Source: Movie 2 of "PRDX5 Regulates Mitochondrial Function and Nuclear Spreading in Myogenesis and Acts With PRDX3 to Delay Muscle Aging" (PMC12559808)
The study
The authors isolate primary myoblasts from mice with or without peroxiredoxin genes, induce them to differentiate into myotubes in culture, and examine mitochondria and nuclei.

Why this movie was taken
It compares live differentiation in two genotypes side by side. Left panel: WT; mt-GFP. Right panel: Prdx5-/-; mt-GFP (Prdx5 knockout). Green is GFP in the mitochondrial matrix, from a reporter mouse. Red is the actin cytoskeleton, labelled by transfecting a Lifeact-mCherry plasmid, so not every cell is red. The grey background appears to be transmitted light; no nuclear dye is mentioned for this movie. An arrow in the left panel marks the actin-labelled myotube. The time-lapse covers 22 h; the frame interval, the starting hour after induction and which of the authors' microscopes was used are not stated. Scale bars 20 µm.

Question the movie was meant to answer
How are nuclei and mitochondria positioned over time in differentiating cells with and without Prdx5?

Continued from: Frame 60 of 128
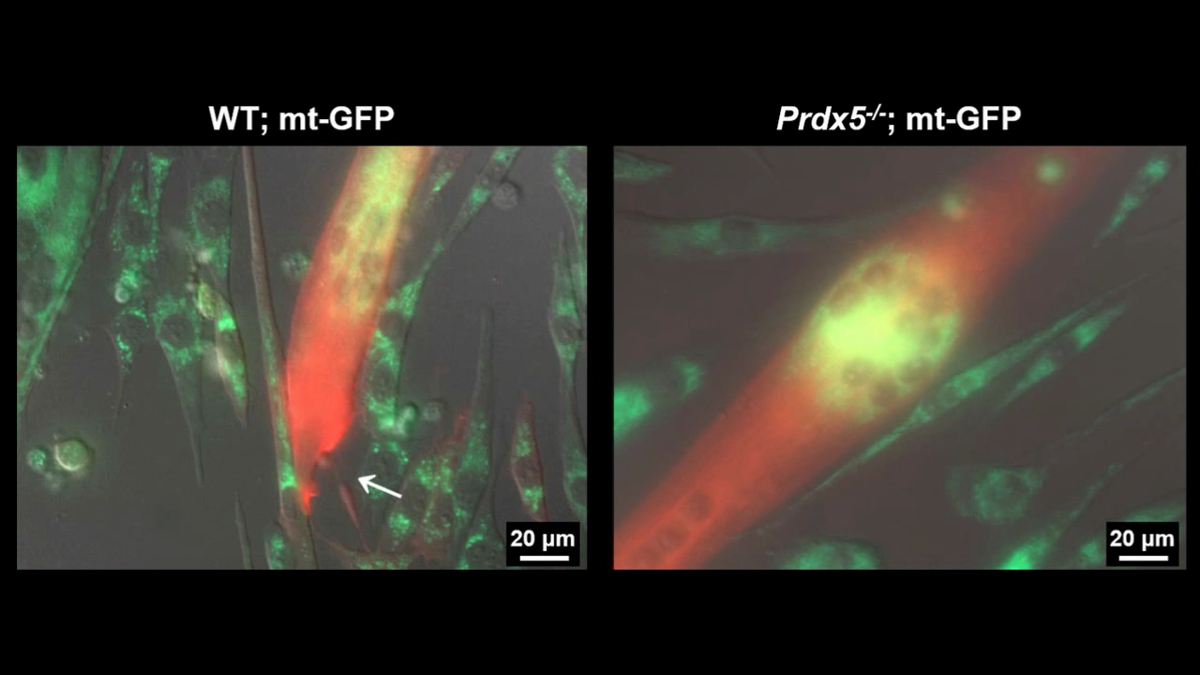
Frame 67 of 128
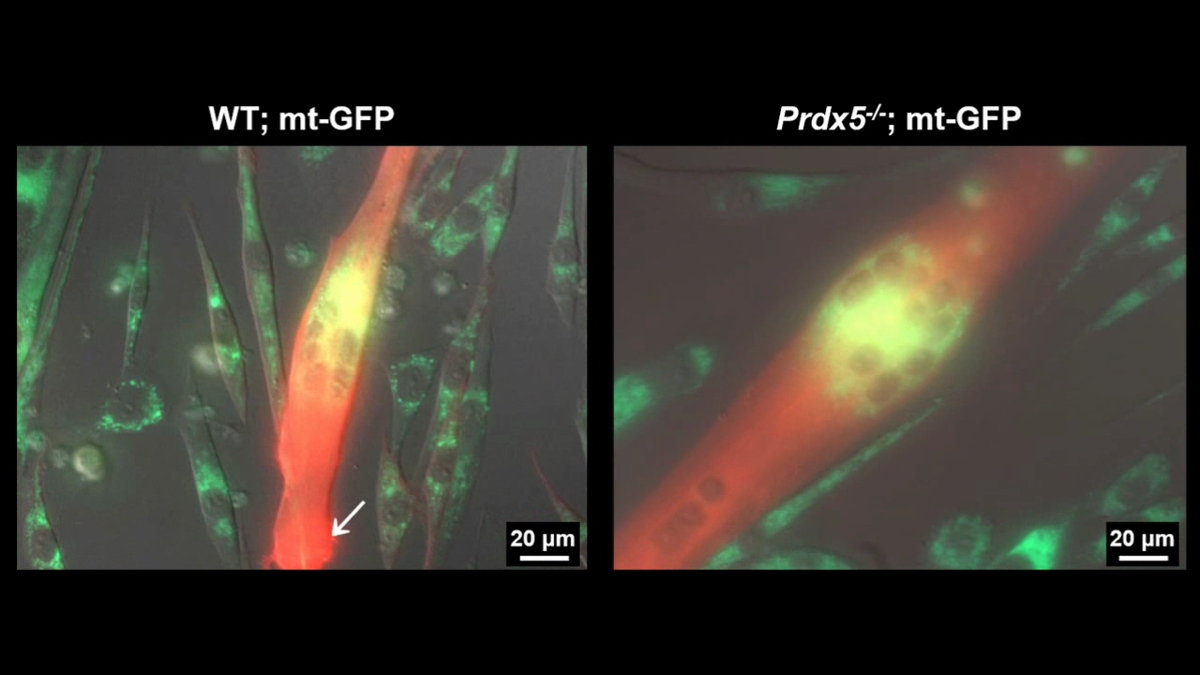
The actin-labelled WT myotube resumes its advance: the bulb refills a tapered process, which runs out of view along the thin tube and then broadens, another probe-and-fill cycle. Its nuclei follow as a compact group, two abreast in places, with the densest mitochondria behind and little GFP in the Lifeact-rich front. The shaft behind narrows and shows no obvious nuclei. This corrects my suggestion of early spreading: the column looked long partly because more nuclei were entering view. Motors may move the group, but forward flow of the whole cytoplasm, squeezed by rear contraction, would also carry nuclei and mitochondria together. The thin tube's outline remains traceable beside the broad one, so fusion is still unproven.

The Prdx5-/- rosette reverses direction, creeping about 7 µm back up the shaft with its ring and mitochondria-dense centre intact. The leading lower-shaft nucleus follows slightly faster and so edges closer, supporting continued gathering. A small GFP-rich focus separates from the rosette's leading edge, probably a clump of mitochondria, while two older foci farther along drift the same way; shared flow or tube sliding may contribute. Both tubes now hold clustered nuclei; the knockout's ring around the mitochondria differs from the WT's nuclei-ahead arrangement.

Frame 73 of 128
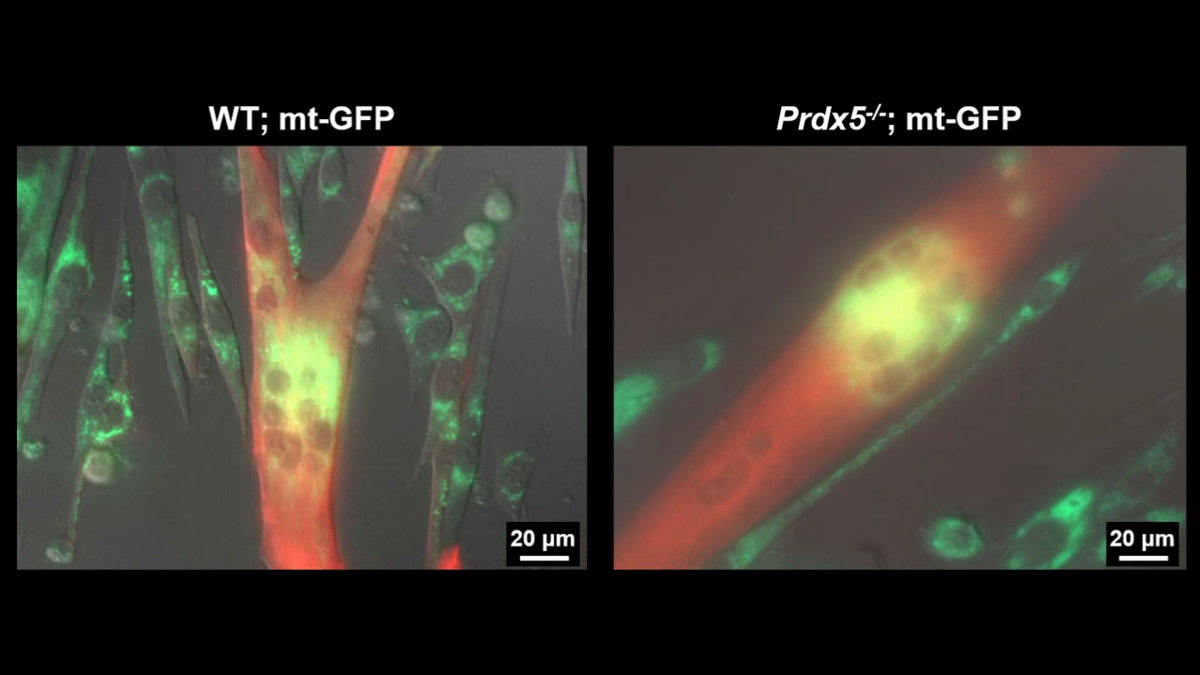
The actin-labelled WT myotube has most likely fused with a slender mt-GFP tube on its flank, probably the thin neighbour followed earlier. That tube had its own outline and no evident Lifeact while its mitochondrial patch slid toward the contact. It is now a Lifeact-positive arm of a Y-shaped myotube, with at least two nuclei in file and no boundary visible at the junction. The weaker Lifeact in the trunk fits dilution by shared cytoplasm, though focus may contribute. The opening itself fell between WT images. Long contact without mixing was therefore probably a prelude to fusion.

At least seven nuclei now show in the trunk, in staggered rows, with mitochondria densest among and behind the rear ones. Some may be newly acquired, but flattening also makes them easier to see. The arm's nuclei may be travelling toward this group.

In the Prdx5-/- myotube, the lower-shaft nuclei move appreciably closer to the rosette, which stays compact around its mitochondria. Gathering continues without spreading, while a slender neighbour stretches alongside without gaining Lifeact.

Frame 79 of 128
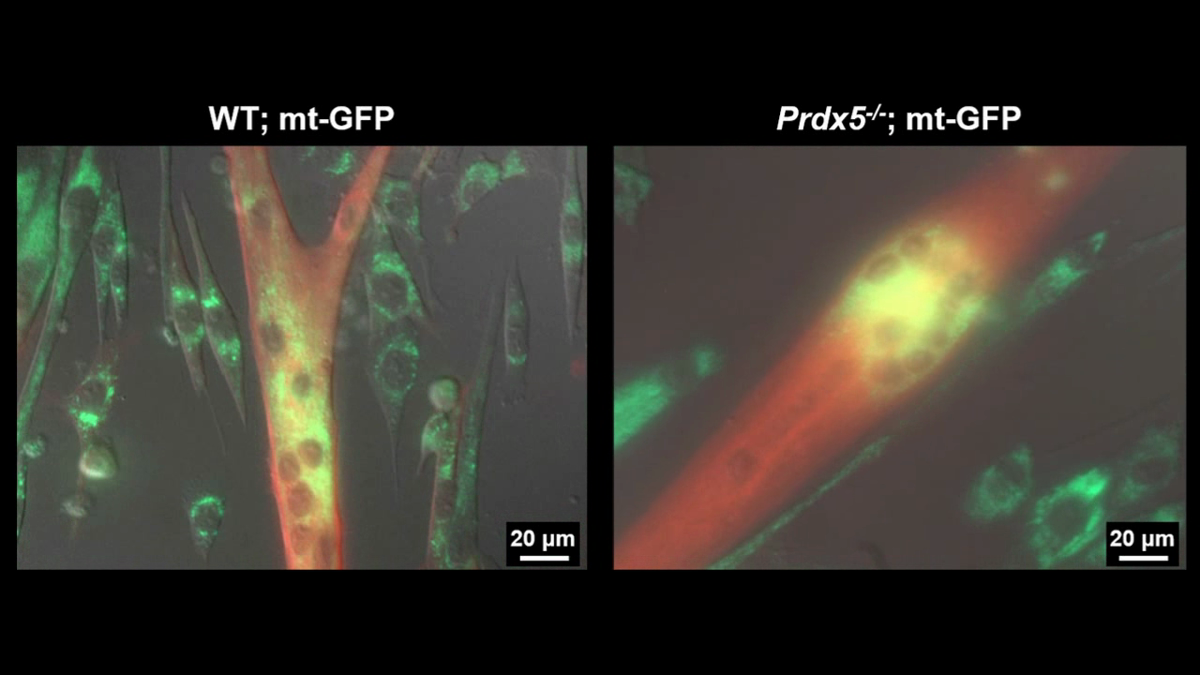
The WT myotube is now spreading its nuclei after fusion. Nuclei that formed a compact, two-abreast block become staggered and nearly single file, over roughly twice the length of trunk. Mitochondria spread with them, extending back toward the fork and forward among the leading nuclei, so the earlier nuclei-ahead arrangement is gone. Motors pushing nuclei apart along microtubules would explain this, but the trunk also narrows, which could squeeze them into file. Nuclei from the flank arm have probably joined from behind, lengthening the row. A nucleus also appears in the other arm where a GFP-positive cell had lain across it; it may have travelled down the arm or come from that cell by fusion.

In the Prdx5-/- myotube, the lower-shaft nuclei string out in file, the foremost nearing the rosette. The rosette keeps its ring around dense mitochondria. Here the two tubes diverge: WT disperses both organelles while the knockout still gathers nuclei, though this is one tube each, possibly at different stages.

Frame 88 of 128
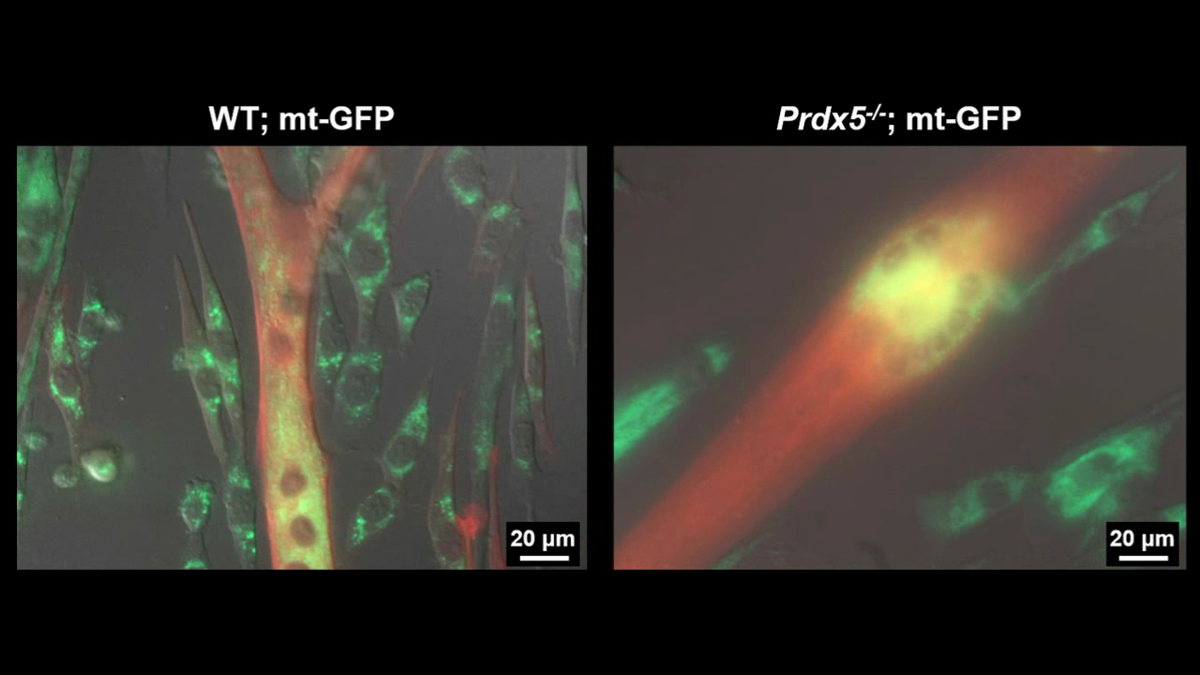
The WT myotube keeps spacing its nuclei. The rear trunk nucleus stays near its place while those ahead move down the tube, so the gap opens to more than 50 µm with nuclei in single file, assuming I have matched them across the jumps. Whole-tube sliding would carry them equally, so unequal movement supports motor-driven transport, though local cytoplasmic flow remains possible. Mitochondria stay behind in the widening gap as a fairly even granular network instead of withdrawing with the nuclei, so the two organelles now distribute partly independently. Another apparent nucleus enters just below the fork, probably from one of the arms. Spacing is still uneven: the two nuclei farther ahead remain about 20 µm apart.

In the Prdx5-/- myotube, two lower-shaft nuclei reach the rosette. The second catches the first, and together they settle against the cluster's near edge, while the third covers about 50 µm and closes to roughly 20 µm behind them. The rosette itself creeps only about 6 µm up the shaft, so the nuclei approach it rather than merely riding with it, as inward motor transport would predict. A GFP-rich patch also pushes out from the rosette's flank, beside the slender neighbour's tip. That neighbour elongates without evident Lifeact transfer.

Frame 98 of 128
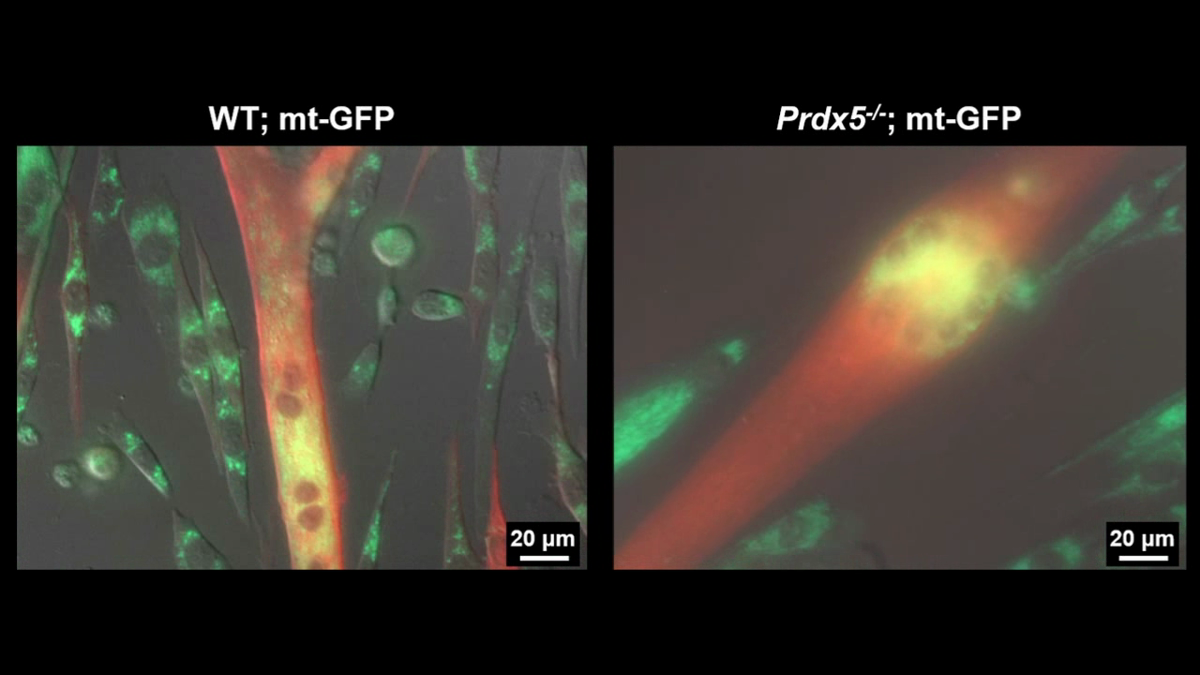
The WT myotube is bunching its nuclei again, so my reading of steady spacing was too simple. The nucleus that entered below the fork comes up behind the rear trunk nucleus, the two move down the tube, and the two leading nuclei close from about 20 to 12 µm apart. The resulting pairs sit roughly 35 µm apart, where the gap had exceeded 50 µm. Unequal movements still favour motors acting on individual nuclei, with local flow possible; in other work, nuclei also move back and forth before settling. Mitochondria concentrate between the pairs, leaving sparse granules behind, so they partly follow the rear nuclei after all.

In the Prdx5-/- myotube, the third lower-shaft nucleus also reaches the rosette's edge, and no nucleus is now distinguishable in the shaft behind it, though softer focus there could hide one. The enlarged cluster shifts about 11 µm farther up the shaft and becomes rounder. Another small GFP-rich focus separates from its upper edge and moves away, probably a mitochondrial clump exported along the shaft, though a poorly resolved nucleus could accompany it. Some organelle export therefore recurs, while the visible nuclei have gathered more completely.

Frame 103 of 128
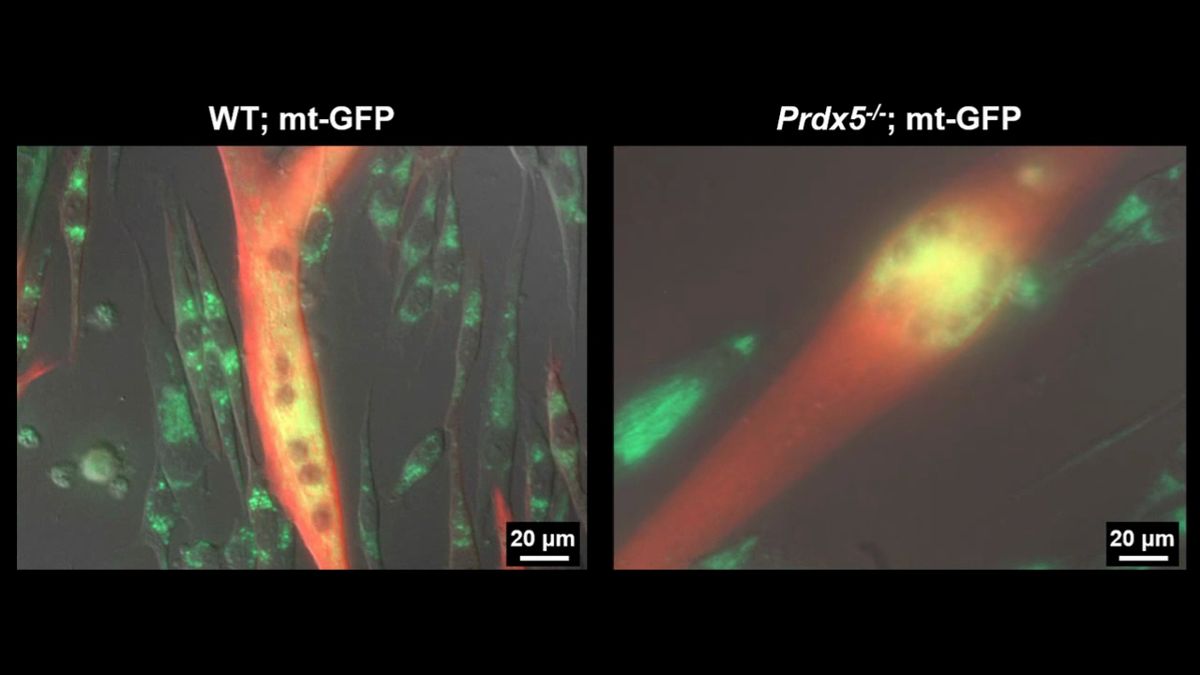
The WT myotube is evening out its row of nuclei again. The rear trunk pair holds its place, but the gap ahead of it shrinks from about 35 to 23 µm. Either the leading pair moved back toward it or one member did and others came from farther ahead; the jumps hide which. That row now ends in a third leading nucleus about 19 µm beyond. A sixth enters just below the fork, probably delivered from the flank arm, where a dark oval first appeared in the GFP-rich region. Unequal, partly backward movement fits opposing motors better than bulk forward flow. Mitochondria stay dense among the forward nuclei and sparse near the new arrival, so they do not accompany every nucleus. A mononucleated cell with perinuclear mitochondria rests against the fork, still without evident Lifeact.

In the Prdx5-/- myotube, the rosette and its mitochondrial core hold still. The small GFP-rich focus moves a few micrometres farther away, so limited export continues without the visible nuclei dispersing.

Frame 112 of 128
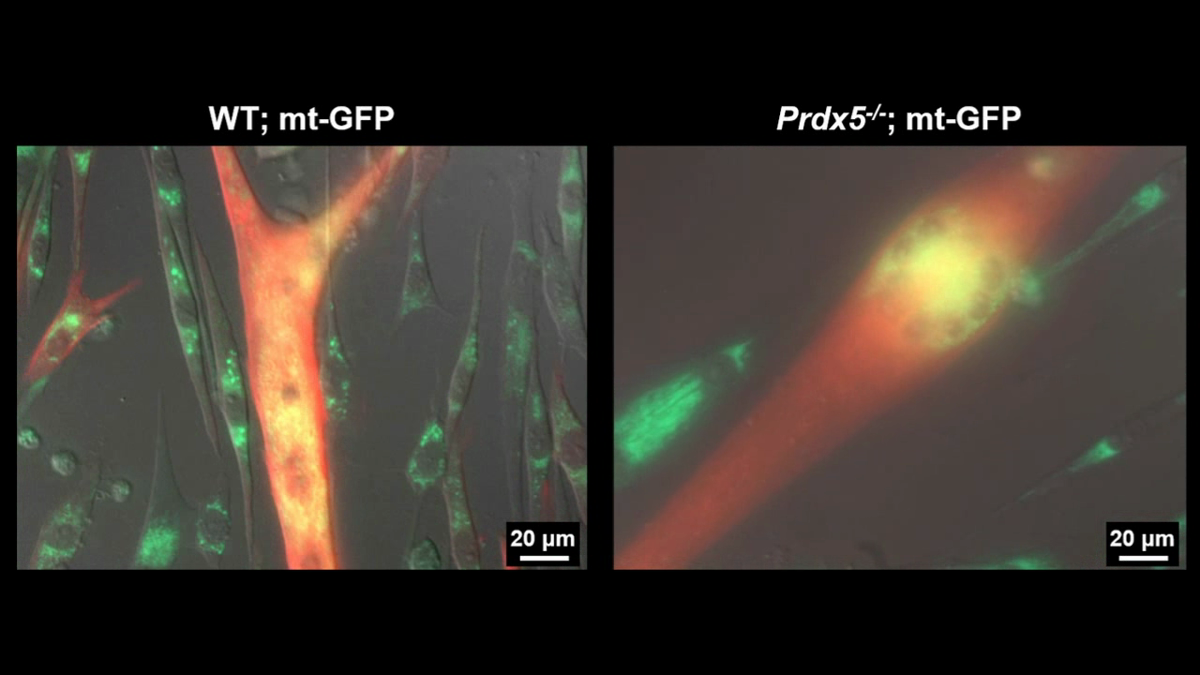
The WT myotube is drawing its arms' contents into the trunk and evening out its nuclei. All the traceable nuclei move down the tube. The fork shifts the same way but less far, so sliding or bulk flow contributes more than my motor-centred reading allowed. Unequal steps remain: the rear nucleus gains on the pair ahead (gap about 43 to 30 µm), while that pair falls behind the next nuclei (23 to about 30 µm), as motor-driven spacing would predict. Another faint nucleus appears below the fork as the flank arm thins, probably delivered from it with the GFP-rich cytoplasm at its base. Mitochondria remain dense among the forward nuclei. The mononucleated cell beside the fork stretches along the trunk without gaining Lifeact, so alignment has not evidently become fusion.

The Prdx5-/- rosette stays in place, its nuclei still ringed around the mitochondrial core. The small GFP-rich focus creeps farther away, and the slender neighbour pulls its body back while keeping a thin tether to the bulge. Organelle export continues without visible nuclear dispersal.

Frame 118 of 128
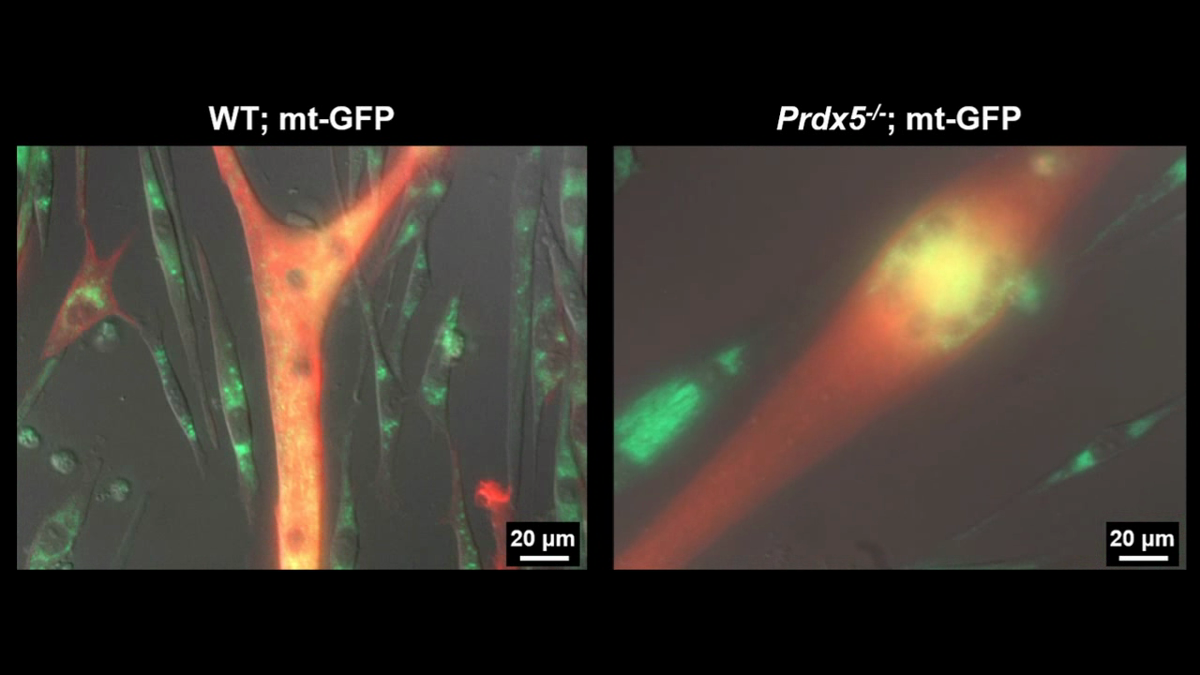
The WT myotube is feeding nuclei from its fork into a lengthening row. Two nuclei appear near the fork, one at the flank arm's GFP-rich base, which supports delivery from the arms. The rear nucleus seen before probably moves down the trunk while its new neighbour stays just below the fork, opening their gap from about 16 to 36 µm, with roughly 70 µm to the next visible nucleus. The fork barely shifts, so sliding of the whole tube no longer explains this. Motors acting on individual nuclei fit, although the trunk narrows from about 30 to 20 µm and contraction could drive local flow. Mitochondria stay spread through the gaps as a granular network. The mononucleated cell beside the trunk pulls away without gaining Lifeact, so that contact did not become fusion.

The Prdx5-/- nuclei stay around their GFP-dense core, and the exported focus hardly moves. The slender neighbour withdraws and its tether fades, but the GFP-positive patch where it touched the bulge stays put. Since that patch first pushed out of the rosette's flank, it is more likely a mitochondria-rich outpocketing of the myotube than a remnant of the cell. The spacing contrast persists, in one tube per genotype.

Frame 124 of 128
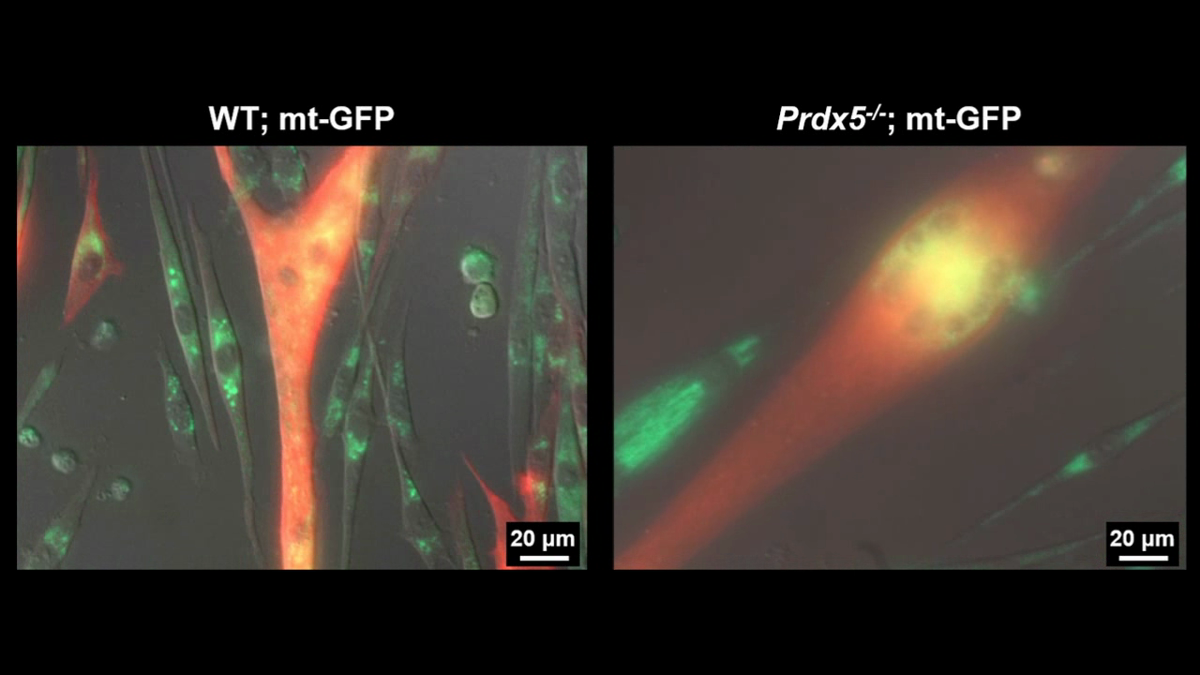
The WT myotube is sending a nucleus down its trunk while others wait at the fork. The second nucleus below the fork, if matched correctly through the intermediate image, travels roughly 70 µm along the tube, yet its former neighbour hardly shifts, so their gap widens from about 36 to 105 µm. Another nucleus edges in from the flank arm's base to about 16 µm from the fork nucleus, strengthening the case for delivery from the arm. Selective movement favours motors, but the trunk also thins to about 13 µm, and contraction or stretching could drive local flow. The flank arm swings toward the trunk's axis, as tension would cause. Mitochondria continue through the nucleus-poor trunk, so they need not stay beside nuclei.

A nearby WT cell rounds up beside a rounded partner; division, detachment or death could explain this.

The Prdx5-/- nuclei remain ringed around their GFP-dense core, and the exported focus barely moves. The contrast is persistent clustering versus transport that is active but still unevenly spaced.

